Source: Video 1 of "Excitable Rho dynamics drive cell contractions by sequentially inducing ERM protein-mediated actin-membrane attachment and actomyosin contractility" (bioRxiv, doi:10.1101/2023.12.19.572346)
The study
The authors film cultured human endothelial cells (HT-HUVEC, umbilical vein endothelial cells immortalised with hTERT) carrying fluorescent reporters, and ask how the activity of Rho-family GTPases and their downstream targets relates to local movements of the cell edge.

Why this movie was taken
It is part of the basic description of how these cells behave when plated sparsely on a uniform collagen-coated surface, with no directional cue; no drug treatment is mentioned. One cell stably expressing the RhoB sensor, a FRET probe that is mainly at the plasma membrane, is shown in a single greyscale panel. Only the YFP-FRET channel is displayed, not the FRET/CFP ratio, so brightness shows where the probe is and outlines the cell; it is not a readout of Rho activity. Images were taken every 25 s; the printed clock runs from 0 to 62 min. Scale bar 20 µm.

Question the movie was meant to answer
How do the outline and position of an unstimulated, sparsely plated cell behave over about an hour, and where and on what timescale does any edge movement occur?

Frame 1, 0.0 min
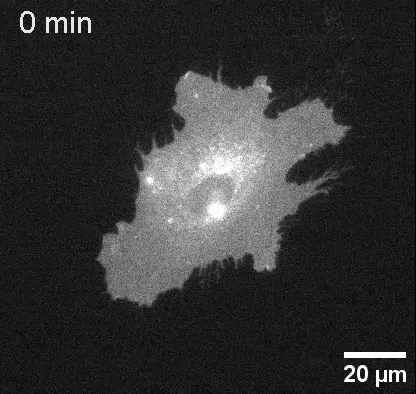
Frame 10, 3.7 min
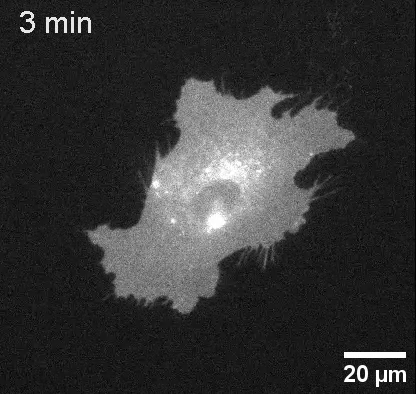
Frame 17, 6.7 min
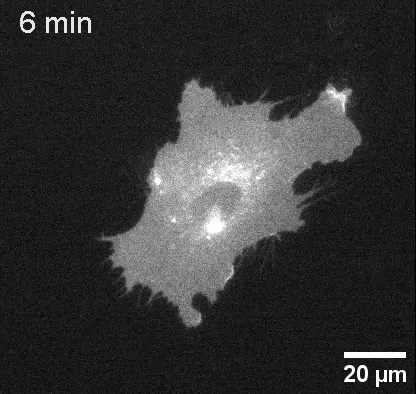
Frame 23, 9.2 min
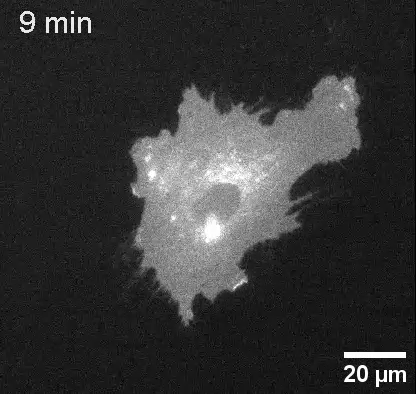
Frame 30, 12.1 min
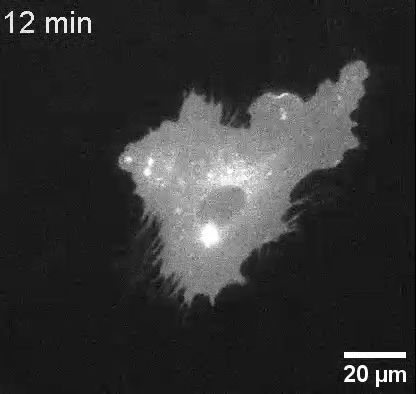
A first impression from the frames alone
A stable internal axis points along the cell's slow drift although the edge has no stable front. Frames: the granular bright cloud stays on the upper to upper-right side of the nucleus from 0 to 62 min, while every edge sector changes. The footprint centre moves about 14 µm and the nucleus about 7 µm toward the upper right (summary measurements). Known: the Golgi or recycling compartment often lies ahead of the nucleus in migrating endothelial cells. Inference: the cell may hold a concealed polarity that biases the sum of many unstable edge cycles. 'Undirected drift' would then be incomplete. One cell and one direction cannot exclude coincidence.

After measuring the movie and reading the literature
Cell's inner axis not shown to steer drift
In one cell, a bright patch of internal membrane stays on one side of the nucleus for an hour while the cell outline shifts about 14 micrometres in bursts, roughly 35 degrees off that direction; one cell cannot show steering, and the two sister cells with a usable patch do not clearly support it.

The test this claim needs, the starting axis against later movement in many marked cells, cannot be run on these movies. What follows is one cell, with two sister cells that have a usable membrane cloud.

The fixed cloud is real. From the nuclear centre it lies at 67° at the start and 61° at the end, and this holds for every threshold tried. The footprint centre moves 14.2 µm and the nucleus 6.9 µm. A fixed substrate mark speaks against stage drift.

The alignment is loose. The footprint goes at 33° and the nucleus at about 5°. Allowing for error in the early nuclear centre, which a bright body partly covers, the axis is 25-42° from the first and 50-77° from the second. Nor is the movement a slow drift. More than half comes in the first 13 minutes, when the lower-left lobe is withdrawn and the upper-right side fills; little progress follows for 45 minutes, then a late step. During the first burst the nucleus moves about 100° away from the cloud. Against step reshuffling the displacement is marginal (p = 0.02 to 0.12).

Some results favour the first reader. In the last twenty minutes motion runs close to the axis, the mean cosine between axis and next ten-minute step is positive (0.36 footprint, 0.23 nucleus, six windows), and from frame 21 the footprint is only 14-17° off for late end points. A weak bias is therefore not excluded.

The outline has its own asymmetry: all 12 edge sectors reverse 2 to 7 times, but the right and upper-right gain about 650 µm² and the lower-left loses about 530 µm². The cloud points, on average, toward the footprint centre, but does not follow it in time (r = 0.18), so cell shape as the cause of its position is inferred. Faint upper-right residues at the start hint, without proof, that the cell was re-entering old ground.

Neither usable sister cell clearly repeats the finding. The Cdc42-probe cell moves about 125° away from its cloud for half an hour, reverses, and ends aligned; in the other RhoB cell the weak axis is 75° off.

The source paper shows this cell's outlines in Fig. 1a without measuring a net shift or an axis; Figs 2-3 and Supplementary Figs 1-2 do not either. In RPE1 cells with labelled Golgi the axis aligns with effective migration but its starting direction does not predict it (PMC8963884). What remains is an ordinary, unlabelled example in one endothelial cell.

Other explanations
1. Internal axis biases many unstable edge cycles (reader): about 0.15. For: same half-plane, positive cosines, late alignment, known feedback (PMC8963884). Against: 34° and 62° offsets, early nuclear motion the wrong way, 0 of 2 usable sister cells clear. Untested: cause, markers, perturbation.
2. Protrusion aligns the axis rather than the reverse: about 0.15. For: PMC8963884, alignment late rather than early. Against: axis itself turns only about 6° and already pointed up-right; improvement comes from motion, not from the axis turning.
3. Chance agreement of one axis with one displacement: contained in the best explanation; 19% for 34°, about 34% for 62°.
4. Artefact: stage drift (against: mark in place); nuclear-centre error (changes offsets by about ±13°, a check, not the conclusion); below 0.05. 
5. Cloud brightness partly thickness in epifluorescence: open; granular texture argues for membrane, no marker.

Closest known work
Nearest: PMC8963884 (opened passages; eLife 2022). RPE1 cells: Nucleus-Golgi axis aligns with direction of migration (-10° ± 33°, 17 cells), but the initial axis does not correlate with direction of escape from a micropattern; it aligns by the time of escape. Same: nucleus-organelle axis versus motion of single uncued cells. Differs: labelled Golgi, many cells, hours, perturbation, RPE1. Left as new here: only an unlabelled example in one HUVEC.
PMC5898915 (opened passages): endothelial cells; reviews Golgi/centrosome ahead of the nucleus; centrosome dispensable for polarising and moving. Differs: wound and 3D sprouting.
PMC6373915 (opened passages): nucleus-Golgi vector in fibroblasts on flat or wrinkled substrates. Differs: topographic cue.
PMC4857094 (opened passages): RhoB FRET sensor on vesicles in endothelial cells, consistent with the bright internal membrane. No migration axis.
Abstract only, not opened: PMC5201024 (RHO-FAM65A in Golgi reorientation), PMC9179490 (centrosome rearward in Dictyostelium).

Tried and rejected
Threshold segmentation of the nucleus rejected for early frames (blob cuts it to a crescent). Free ellipse fit and its cloud angles discarded (misplaced, misoriented). Automatic registration of the substrate mark failed. My own first wording that the cloud 'tracks' the footprint offset is withdrawn: temporal correlation is only 0.18. Uniform slow drift rejected. Cytosolic probes (Videos 5, 6) are not a test of a membrane axis. Nuclear centres in the other movies were hand-seeded at five times, so those angles are rough.

